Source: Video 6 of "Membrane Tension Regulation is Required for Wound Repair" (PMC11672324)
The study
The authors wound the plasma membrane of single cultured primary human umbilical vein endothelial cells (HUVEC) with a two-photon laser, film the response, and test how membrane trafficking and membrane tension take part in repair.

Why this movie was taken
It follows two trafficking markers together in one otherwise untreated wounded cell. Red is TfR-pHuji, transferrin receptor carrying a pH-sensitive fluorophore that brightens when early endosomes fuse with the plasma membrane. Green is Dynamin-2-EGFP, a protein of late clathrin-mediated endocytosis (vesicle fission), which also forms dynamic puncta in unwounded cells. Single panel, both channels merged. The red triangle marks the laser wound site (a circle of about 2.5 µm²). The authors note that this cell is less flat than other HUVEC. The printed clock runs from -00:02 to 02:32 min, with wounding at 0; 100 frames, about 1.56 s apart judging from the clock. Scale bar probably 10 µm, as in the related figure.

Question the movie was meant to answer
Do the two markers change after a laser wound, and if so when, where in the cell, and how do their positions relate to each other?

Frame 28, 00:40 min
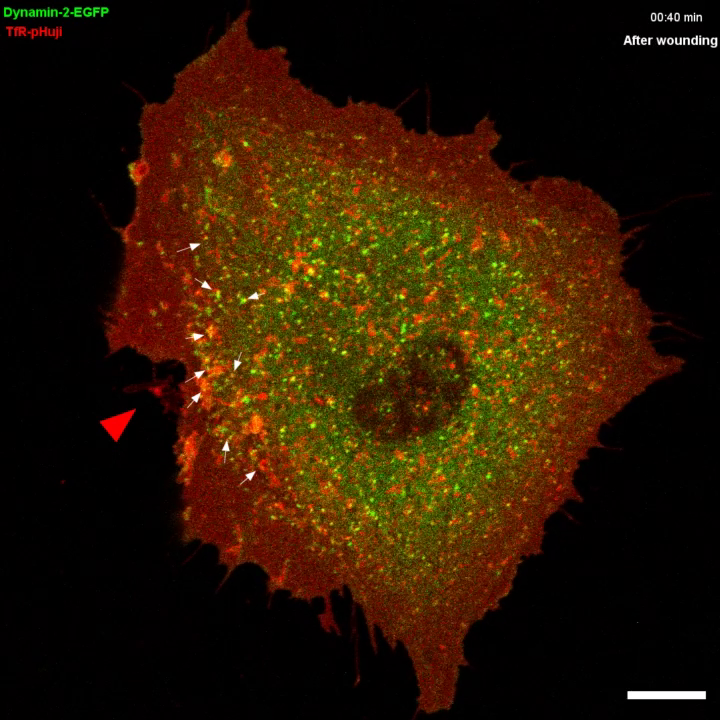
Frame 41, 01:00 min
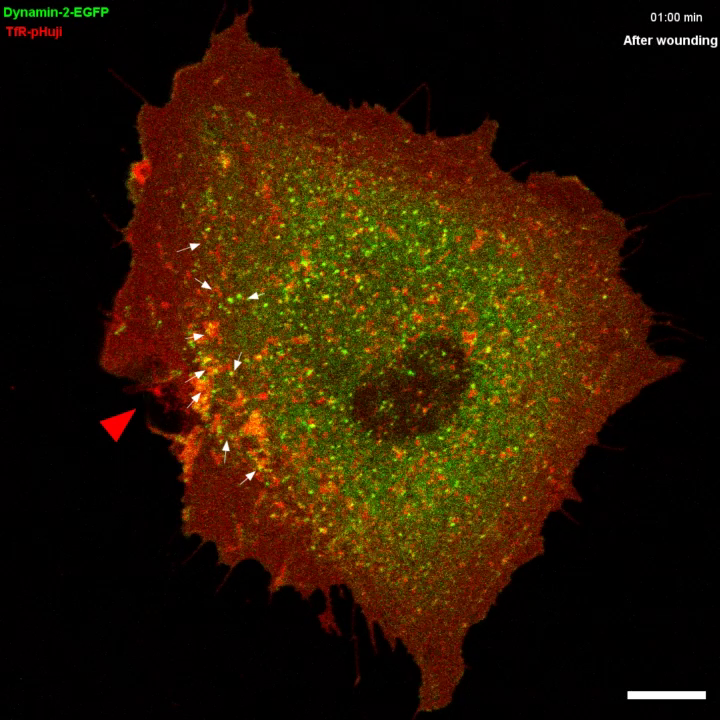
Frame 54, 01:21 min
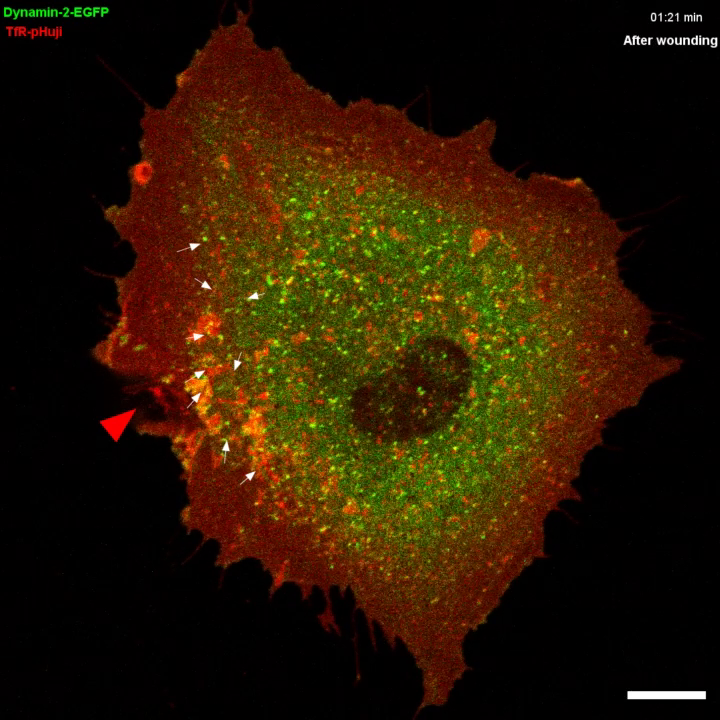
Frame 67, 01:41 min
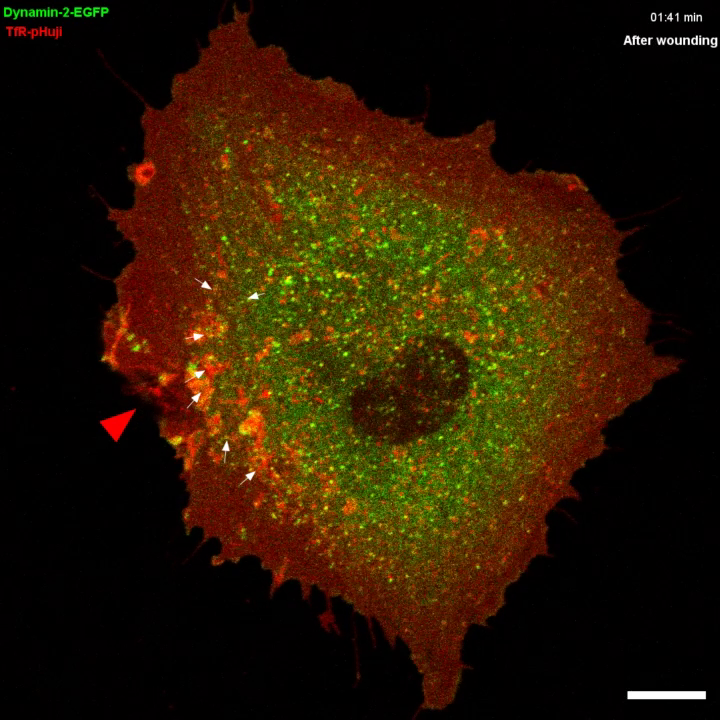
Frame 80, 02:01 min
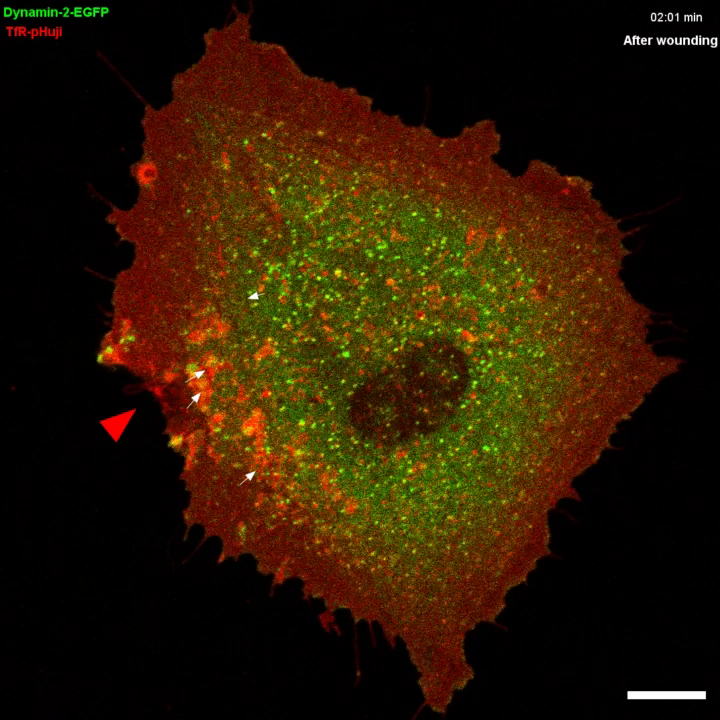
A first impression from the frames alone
Wound-side TfR membrane coalesces into aggregates that persist while dynamin on them rises and then declines. Seen: scattered TfR structures beside the notch merge into broad clusters by about 01:00 and remain to 02:32, while distant structures fade. Dynamin on the clusters peaks near 01:20 and then weakens. Inference: this may be a compound, surface-connected reservoir that is retained rather than retrieved, or a store of neutral, unacidified endosomes plugging the area beneath the wound. A thicker, folded cell body drawn up behind the notch could also concentrate both markers.

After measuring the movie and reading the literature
Recycled membrane lingers behind one wound
In one laser-wounded cell, patches rich in a recycling receptor keep building up behind the wound for about a minute and remain bright at two and a half minutes while dynamin partly leaves them, but other cells from the paper do not clearly show the same persistence.

The clumps are real in this cell, but "coalescence" overstates the movie, and persistence is shown in 1 cell only.

Two limits come first. No late acid, dye or recovery test exists here, so surface reservoir, folds and neutral endosomes cannot be told apart. And the repeat test went against generality: in the only other TfR movie (S5) the wound zone returns towards baseline (2.1, 4.5, 2.4), and Fig S6D shows a control cell without obvious wound-side clusters at 2 min 33 s. Similar frothy clumps appear in Fig S5B at 44-59 s, but without later frames.

Within this cell, wounding brightens TfR-pHuji spots broadly. Far from the wound they mostly fade: the far-right window goes 1.4, 5.2, 1.3, the lower one 1.6, 3.0, 1.5, and the upper region keeps part of its gain. Behind the notch, contrast dips, climbs to 7.6 by about 01:10 and is 7.2 at the end. In unselected tiles, late exceeds early in 6 of 8 within 18 um of the wound, but in only 7 of 58 beyond 25 um; those seven show that the late rise is enriched at, not exclusive to, the wound. Objects become larger and fewer, then partly revert.

Spots were not seen to merge. Image blocks move mostly less than a pixel, and a third of later bright pixels were bright early. This fits muscle-cell work in which early endosomes fuse where they are.

Dynamin peaks near 01:15 on the two largest clumps and falls (86 to 68; 75 to 54) more than red (170 to 156; 166 to 143). On red objects in each frame, wound-side dynamin contrast falls 19 to 10 with no such fall elsewhere. It is an average: by raw intensity, green clearly outpaces red in only 5 of 10 mid-selected clumps, and the per-object contrast never passes its pre-wound level. Amphiphysin in S5 also rises and falls; dynamin in S2 does not fall by 02:32.

Bleed-through and drift fail as explanations, and thicker cytoplasm fits poorly. Folding remains serious: the lamella retracts and re-spreads, and S5's lasting clumps lie on a retracting margin. Against a large accessible fold, FM4-64 does not build up on the dynamin band of S2, in another cell without TfR.

The nearest paper, from the same group, already shows acid-quenchable early clusters and convoluted membranes at wounds. What is left is one cell's late growth and persistence; an acid pulse at 60 and 140 s in several cells would decide.

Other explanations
(1) Retraction folds or ruffles of the plasma membrane, about 30%. For: lamella retracts and re-spreads over the notch (notch-box red 38.8 > 14.8 > 47.8); S5's lasting clumps sit along a retracting margin with fibres; the caption calls this cell less flat. Against: no FM4-64 build-up in S2; some clusters lie well behind the margin. A fold adds membrane without cytosol, so the green test does not exclude it.
(2) Neutral, unacidified endosomes below the wound, including retrieved vesicles not yet reacidified, about 18%. For: late brightening without a new general burst. Against: nothing direct; pHuji mixes pH and amount.
(3) Thicker cytoplasm, about 5%. Late cluster red is about 73% above its ring, green about 20% (late-defined wound mask, frame 100). Dynamin is an imperfect volume marker.
(4) Bleed-through, focus or bleaching, about 2%: green falls while red stays; drift at most 2 px.
Selection of clusters inflates the peaked curves but not the window and tile results.

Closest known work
PMC10161044 (opened, passages), nearest: same lab, HUVEC, immediate acid-quenchable TfR clusters and CLEM with convoluted vesicular membranes and extensive accumulation of vesicular structures at wounds. Same: endosomal membrane gathered at the wound. Left as new: in one cell, late local growth and persistence with dynamin arriving and partly leaving.
PMC10667805 (opened, passages): C2C12 early endosomes fuse in place, no homotypic fusion or migration to a patch; endocytosis rises only >3 min after focal injury. Agrees on no merging; differs in timing.
PMC13762749 (opened, passages): worm epidermis, EEA-1 and RAB-7 membranes gather at wounds beside a persistent ESCRT-III assembly. Same broad kind, different system.
PMC4217495 (abstract only): receptors can stay clustered at the insertion site after a persistent fusion mode; no wound.

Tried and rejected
First threshold (70) and annotation mask joined the whole membrane and hid the distant region; replaced by local contrast with a white-arrow mask. Mean curves of mid-selected clusters rejected as biased. Transport of spots into clumps not supported by block registration. Thickening rejected as main cause. FM4-64 in S2 was read from the merged display with a constant offset on green puncta before wounding, so only its change was used. A claim that dynamin leaves every clump was dropped after counting (5 of 10). A claim of general persistence was dropped after Fig S6D and S5.

